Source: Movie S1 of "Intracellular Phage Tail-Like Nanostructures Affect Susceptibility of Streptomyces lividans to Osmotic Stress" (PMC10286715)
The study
The authors study SLPs, phage tail-like particles related to contractile injection systems, made by the filamentous bacterium Streptomyces lividans. They examine where the particles are located and what happens to strains that lack them.

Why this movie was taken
It is live imaging of a strain in which the gene for the SLP sheath protein, SlpS, is replaced at its native chromosomal locus by a fusion with the fluorescent protein msfGFP. Spores on cellophane on solid BeG medium were inverted onto a glass-bottom dish, precultured for 2 days, then filmed at 30°C by confocal microscopy. Single panel: bright field (grey, mycelia) merged with SlpS-msfGFP fluorescence (green). No drug or stress treatment is mentioned. The caption says 38 h of cultivation with one image per hour, but the file has 31 frames, so the exact time span is unsure; the small clock at bottom right is hard to read. Scale bar (bottom left) 30 µm.

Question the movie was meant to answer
Where is the SlpS-msfGFP signal found as the mycelia grow, and does its distribution or amount change over time?

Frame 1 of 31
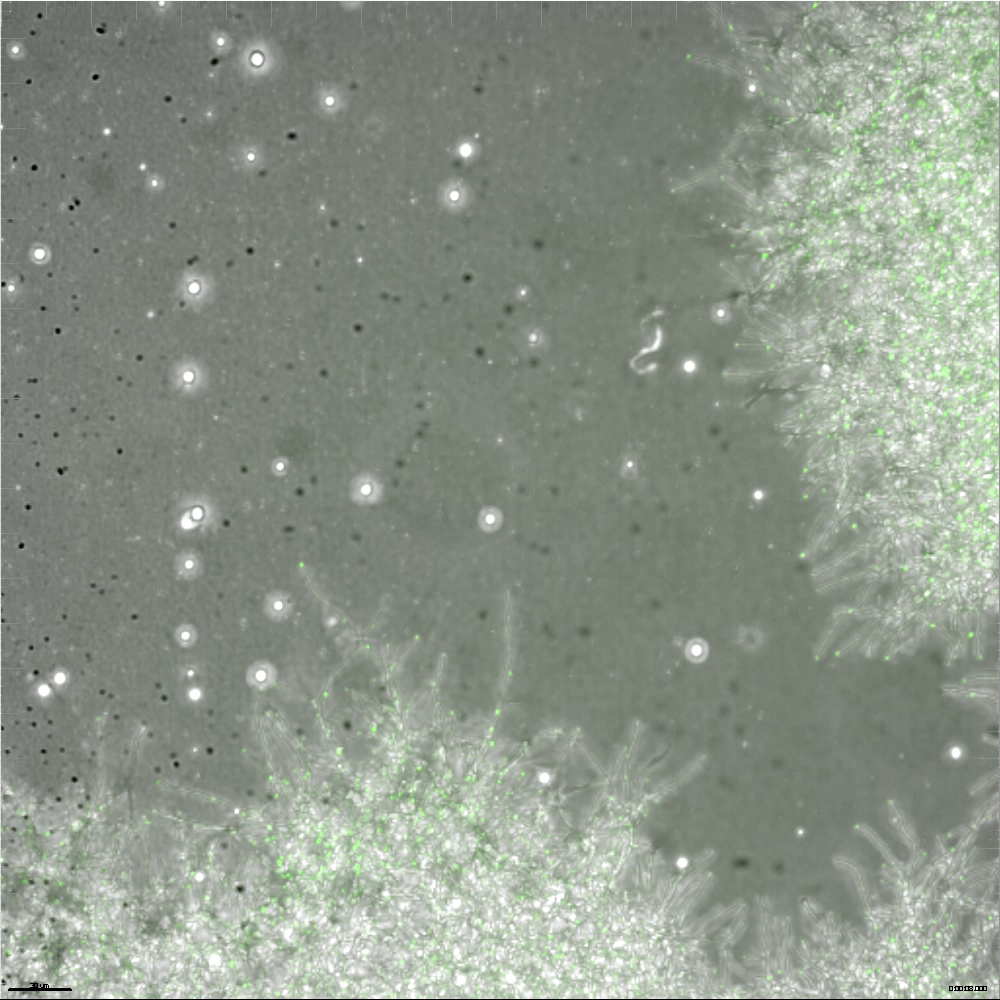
Streptomyces lividans grows as branching hyphae, long multigenomic compartments separated by occasional cross-walls. In Streptomyces generally, new wall is inserted at the hyphal tip, where the DivIVA-based polarity machinery sits, and branches arise when new tips form along the side walls. This strain makes SLPs, relatives of contractile phage tails: in such systems, SlpS-type sheath subunits stack around an inner tube on a baseplate, and sheath contraction drives the tube forward. Because slpS-msfGFP replaces the native gene, the signal reports where sheath protein accumulates under its own chromosomal control. It cannot by itself tell extended from contracted sheaths, or single particles from clusters or fusion aggregates.

After two days of preculture, the mycelium is established as dense mats, with younger hyphae fanning from their margins into unoccupied medium. SlpS is already present without any applied stress, as discrete foci rather than an even cytoplasmic glow. Several foci sit at or near the tips of marginal hyphae and others lie along the shafts, while some hyphae show none. Foci are most numerous inside the mats, though stacked hyphae there would raise the count even if each held equal amounts. The open medium lacks obvious foci, consistent with SlpS staying associated with the hyphae. As the tips extend, the test is whether foci travel with them, stay behind or newly appear.

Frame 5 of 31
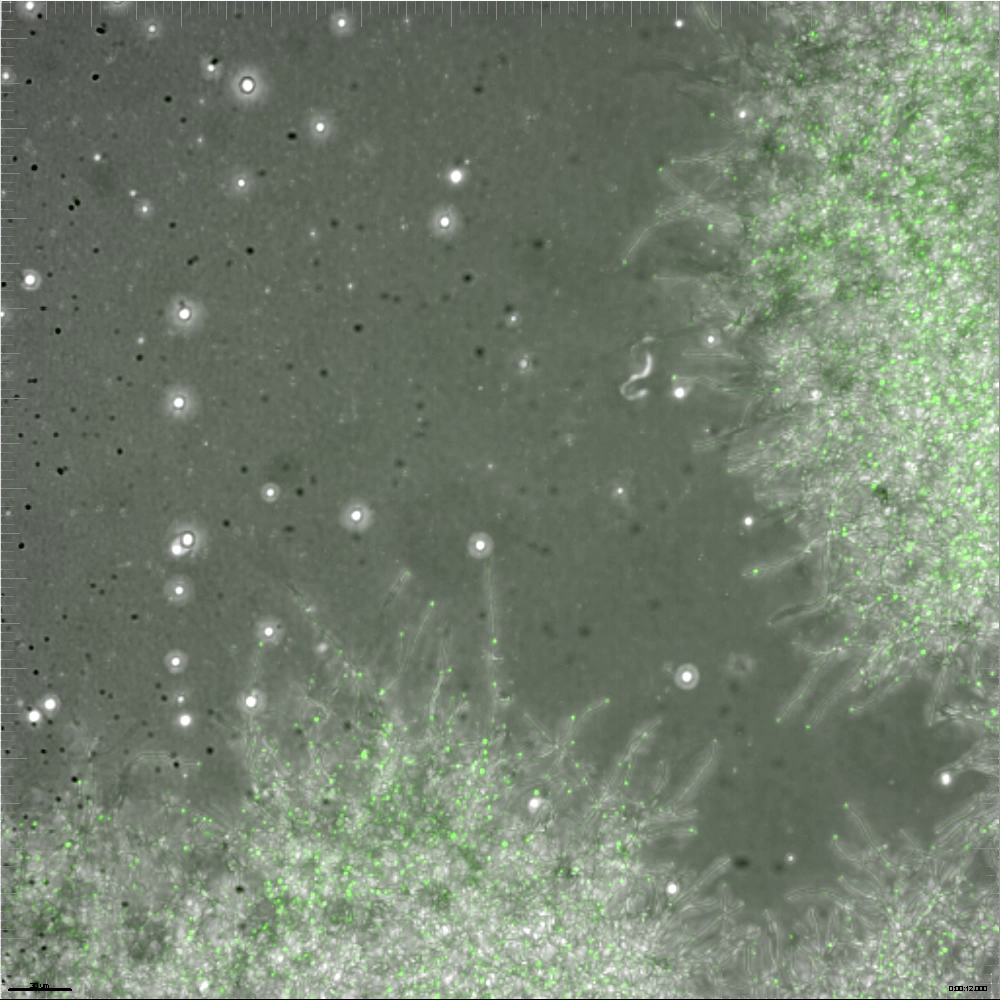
The marginal hyphae are elongating at their tips and carrying SlpS with them, so the mycelium keeps invading fresh medium while its newest compartments hold sheath protein. Allowing for whole-field drift, several tips advanced roughly 20–25 µm, about 5–6 µm per hour if frames are hourly. On the clearest hypha one focus stays at the advancing tip frame after frame, then ends slightly behind the apex. Neighbouring tips also keep foci while extending.

This argues against these foci being fixed to old side wall, which tip growth would leave behind. They are probably held near the apex or swept forward with the cytoplasm; repeated assembly at the tip would look the same at this sampling. A visible apical focus does not seem to be required for growth, because one long hypha extended about 22 µm with bright foci only along its shaft. Another hypha began with a tip focus that disappeared within one frame, but its end then darkened and faded as if leaving the focal plane, so neither SlpS loss nor arrest can be read from it.

Foci stand out more in the mats, but the dimmer bright field exaggerates any increase.

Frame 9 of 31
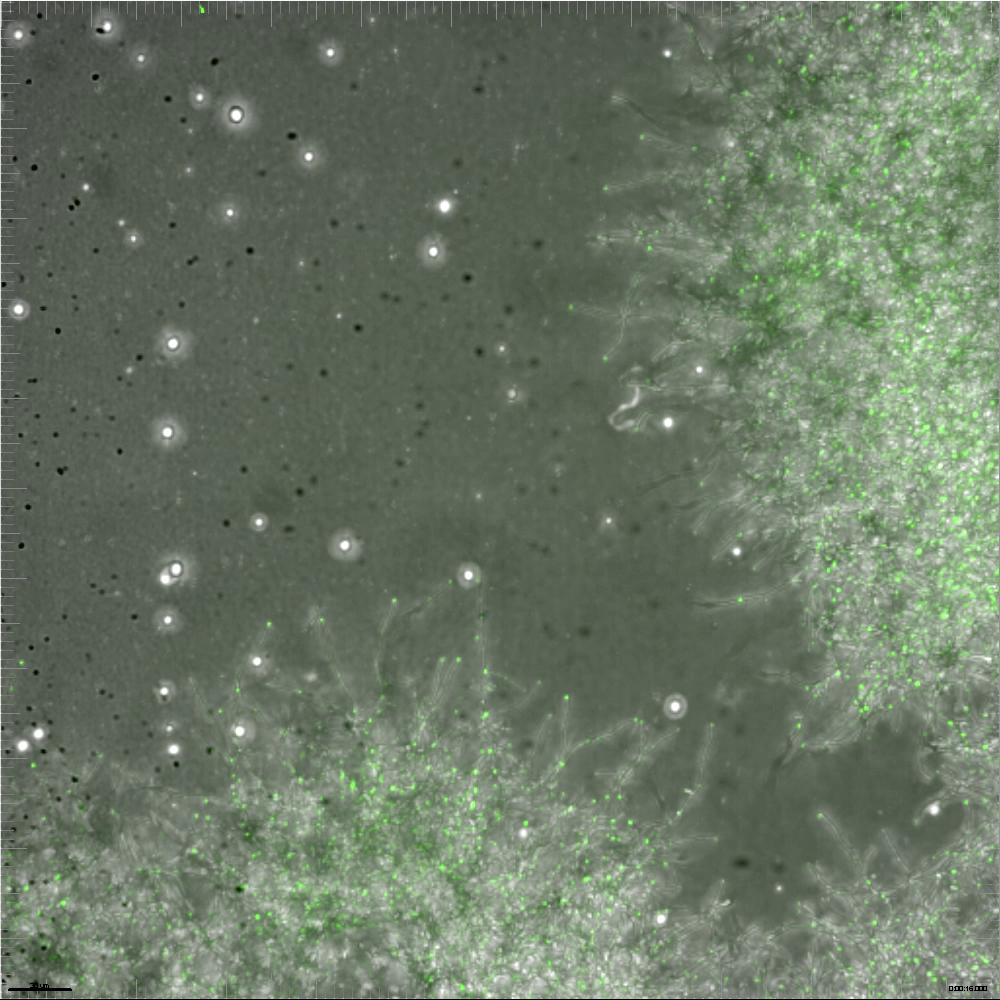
The mycelium keeps spreading by tip growth, but its SlpS foci now behave in two ways: some advance with the apex while others stay where they are. An isolated marginal hypha, whose focus lay just behind the apex at frame 5, extended nearly 20 µm further. That focus stayed almost fixed relative to the surrounding medium, so the newly built apical stretch shows no bright focus. Two foci along the long hypha's shaft also held position, while other marginal tips still carry foci forward.

This narrows the earlier argument against side-wall attachment, which holds only for foci still moving with tips. Foci are probably assembled or swept along near the apex, and some are then left behind in the subapical hypha. Tethering to membrane or nucleoid, or clusters too large to move through crowded cytoplasm, could explain the parking; these images cannot separate them.

Foci remain abundant in the mats without a convincing rise in brightness, and nothing suggests broad release into the medium.

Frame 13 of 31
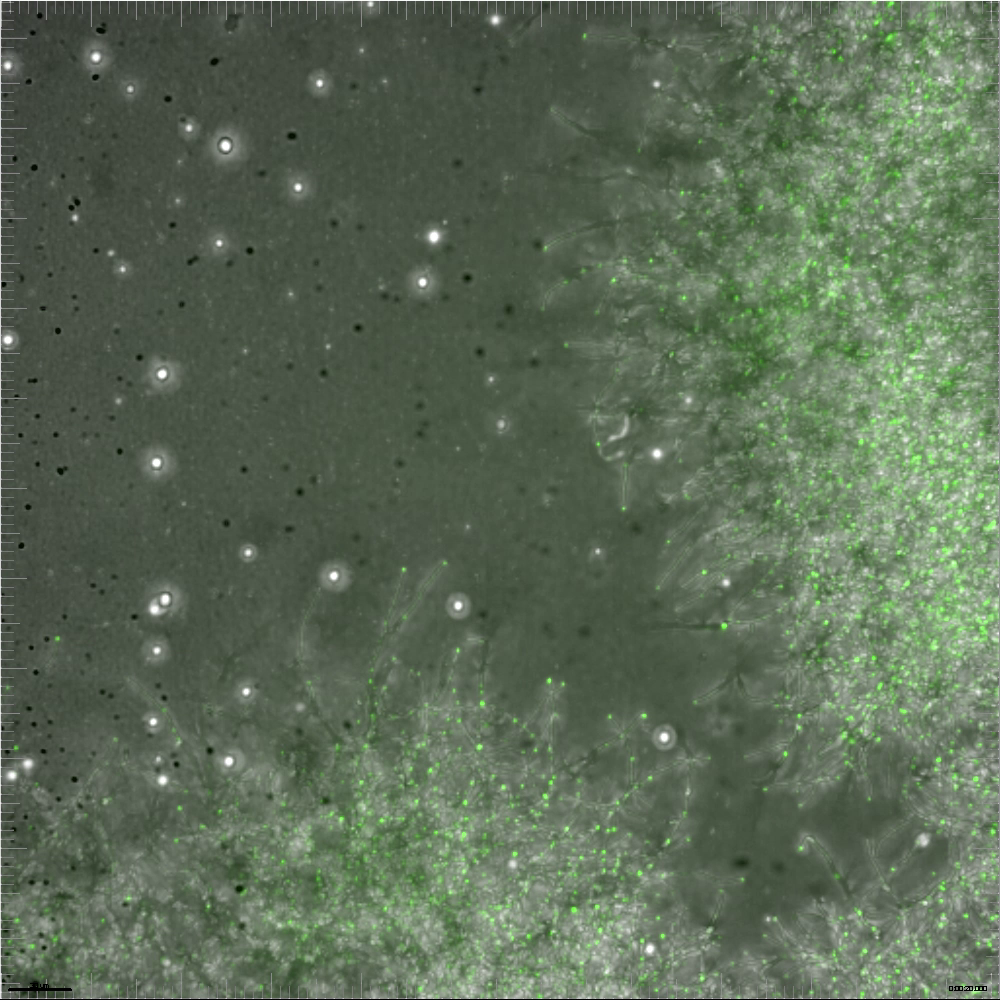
The mycelium is filling the open medium by continued tip growth, adding SlpS at both its growing ends and its older segments. After allowing for drift, the fastest marginal tips gained about 20–30 µm over four clock steps, probably four hours. Many still carry apical foci, including a hypha newly extending from the facing colony.

The clearest hypha strengthens the parking idea. Its tip advanced roughly another 15 µm while its focus stayed almost in place, so growth is leaving that focus further behind. The focus also looks larger, perhaps because sheath protein keeps joining it, though one focus near the focal plane is weak evidence for growth.

In the gap between colonies, one hypha stops advancing outward because its apex curls back on itself into a hook. The tip keeps elongating around the bend, at roughly 3 µm per hour, about half the pace of its faster neighbours, and its SlpS focus stays at the apex through the turn. That ties the focus to the growing end rather than to a fixed place in the medium. An obstacle or an off-centre apical growth zone could turn the tip; the frames do not say which. A second focus became clear along its shaft, by local assembly or by entering the focal plane. No change suggests release of SlpS into the medium.

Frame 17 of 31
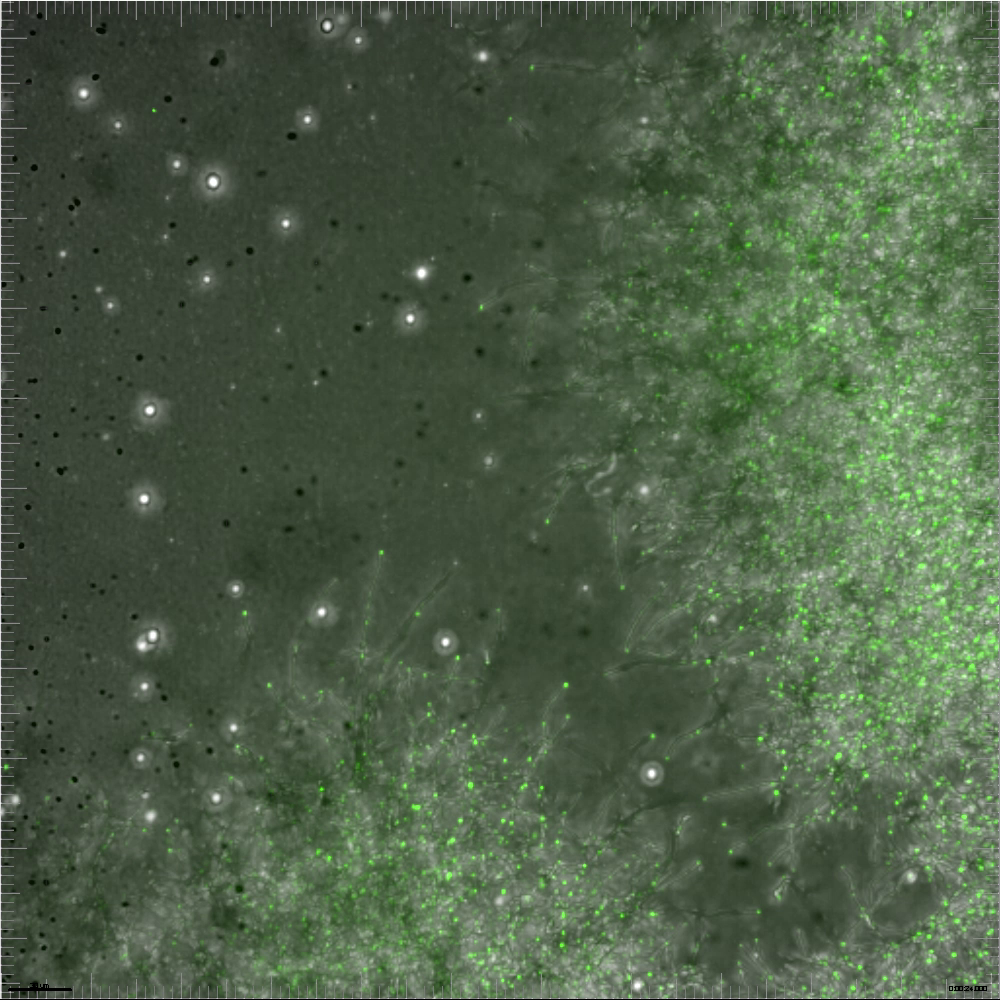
The mycelium keeps extending at its tips and closing the gap between colonies, still handling SlpS in two ways: some foci ride with growing ends, others stay parked behind. After drift correction, several marginal tips gained roughly 20–27 µm over four clock steps, with foci at or near the apex throughout. Such sustained association suggests apical retention or repeated assembly there rather than a chance position.

On the clearest hypha, the parked focus still has not moved relative to the medium, although the tip grew another 15 µm or so. That focus now looks smaller than at frame 13, so its earlier apparent enlargement was probably a focal effect rather than accumulation of sheath protein. A fainter focus on its tip-ward side could be new assembly, or simply have come into focus.

Hyphae from facing margins now reach further into the gap with no obvious loss of SlpS. A few foci there lack a visible hypha, but out-of-focus filaments could explain them; they do not establish release.

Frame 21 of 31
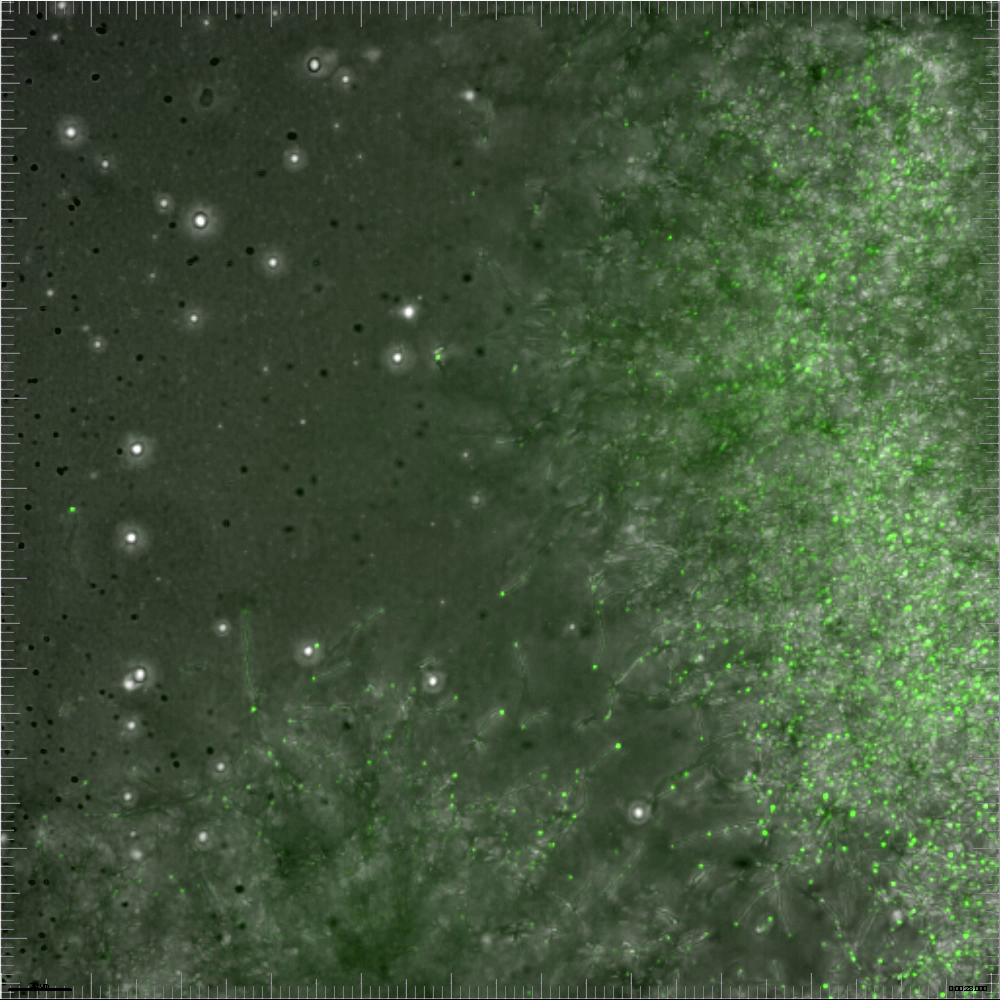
The larger colony keeps extending tips into the gap, and these tips still carry SlpS. After drift correction, three marginal tips advanced about 15–22 µm over four clock steps, each with a focus staying at or near its apex. That steadiness strengthens the case for retention or renewed assembly near growing ends.

The parked focus on the larger colony's clearest hypha stayed sharp and in place for two more frames, by when the apex lay roughly 50 µm ahead of it; it then dimmed as its hypha blurred. Since frame 5 it had crept only about 7 µm. Along one hypha in the gap, SlpS now appears as a row of foci where mainly tip and base foci were clear before. Assembly along the existing shaft could produce this, although the hypha's plane of focus may also have changed.

The main event is mechanical. In the last step the facing colony's mycelium slid and stretched by some 10–25 µm, while the larger colony and the medium held still. Its hyphae and foci moved together, its interior blurred, and only about a fifth of the mat's sharp foci remain visible. Simultaneous displacement and blurring point to the mat slipping or lifting out of the focal plane rather than to loss of SlpS, and the apparent leap of its leading tip is displacement, not growth. No spread into the medium is evident.

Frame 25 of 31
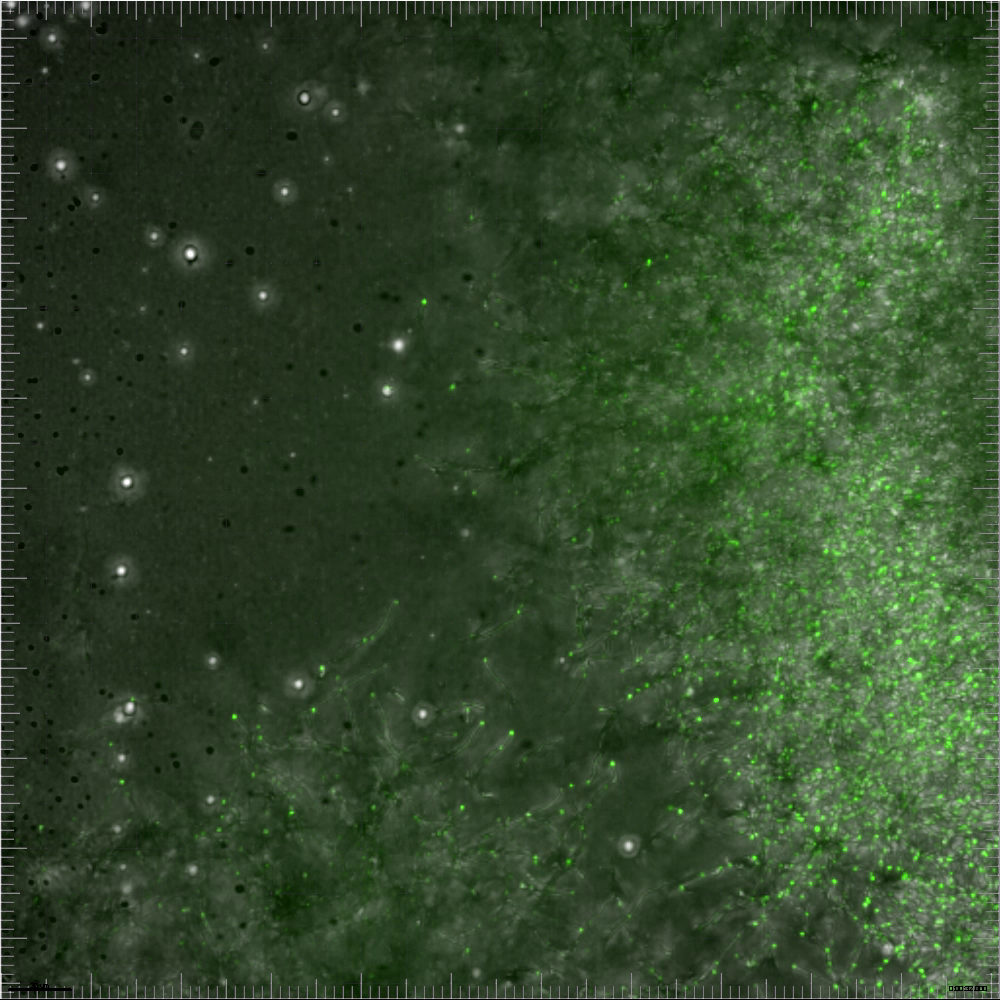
The mycelium is still extending tips into the gap, and SlpS again divides into moving and stationary foci. After drift correction, one long hypha from the facing colony lengthened by about 20 µm over four frames and now shows foci near its apex and along its shaft. Ahead of the larger colony, a hyphal end with one focus resolves, two frames later, into two foci that diverge from the same place. One goes on at about 5–7 µm per hour, an ordinary pace for tips here. The other turns sharply and covers about 40 µm in the interval, peaking near 16 µm per hour. Both probably sit in tips, from a forked apex or two overlapping hyphae; the fast one may also have swung sideways, since its hypha is barely visible.

In contrast, the row of foci on a gap hypha persists throughout, and its leading focus hardly moves relative to the medium. This persistence makes a passing focal artifact less likely and supports parking, but does not show where those foci were assembled.

An upright hypha from the facing colony faded from view; focal change is likelier than demonstrated lysis. The larger mat remains rich in foci with no convincing rise in SlpS amount, while the facing mat keeps the few sharp foci left after its displacement. There is no visible widespread release.

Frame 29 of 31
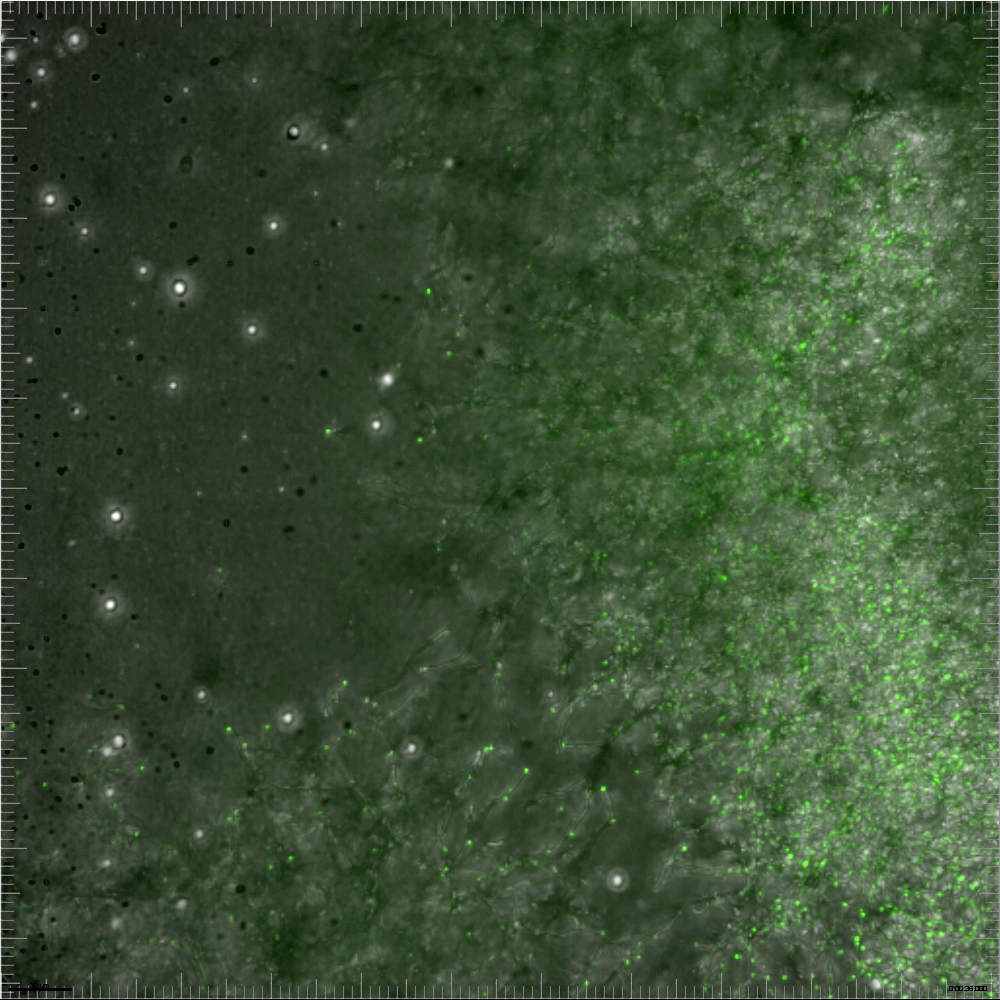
The mycelium is still pushing tips into open medium, and SlpS keeps pace with several of them. Ahead of the larger colony, several separate foci each advance by about 13–24 µm over four frames after drift correction. One of them moves outward at the end of a faint hypha, and another belongs to the far-reaching set I previously guessed was riding tips. A focus at the facing colony's margin gains about 17 µm. Steady outward motion in different directions is hard to explain by passive drift of free particles, so these foci probably sit inside extending apices.

The brightest focus in the gap barely moves, but it is not parked behind a growing tip. It sits at the end of the facing colony's leading hypha, the one that leapt with its mat, and that end has gained only about 5 µm in these four frames. An apical SlpS focus can therefore persist on a tip that has almost stopped. On the row of gap foci, the leading focus does hold position along a shaft while it remains visible, although the row dims and a dark, blurred line now runs there.

Foci in the mats weaken in one step, as the bright field suddenly lightens. A focal or contrast change is therefore likelier than SlpS breakdown, and nothing suggests broad release.

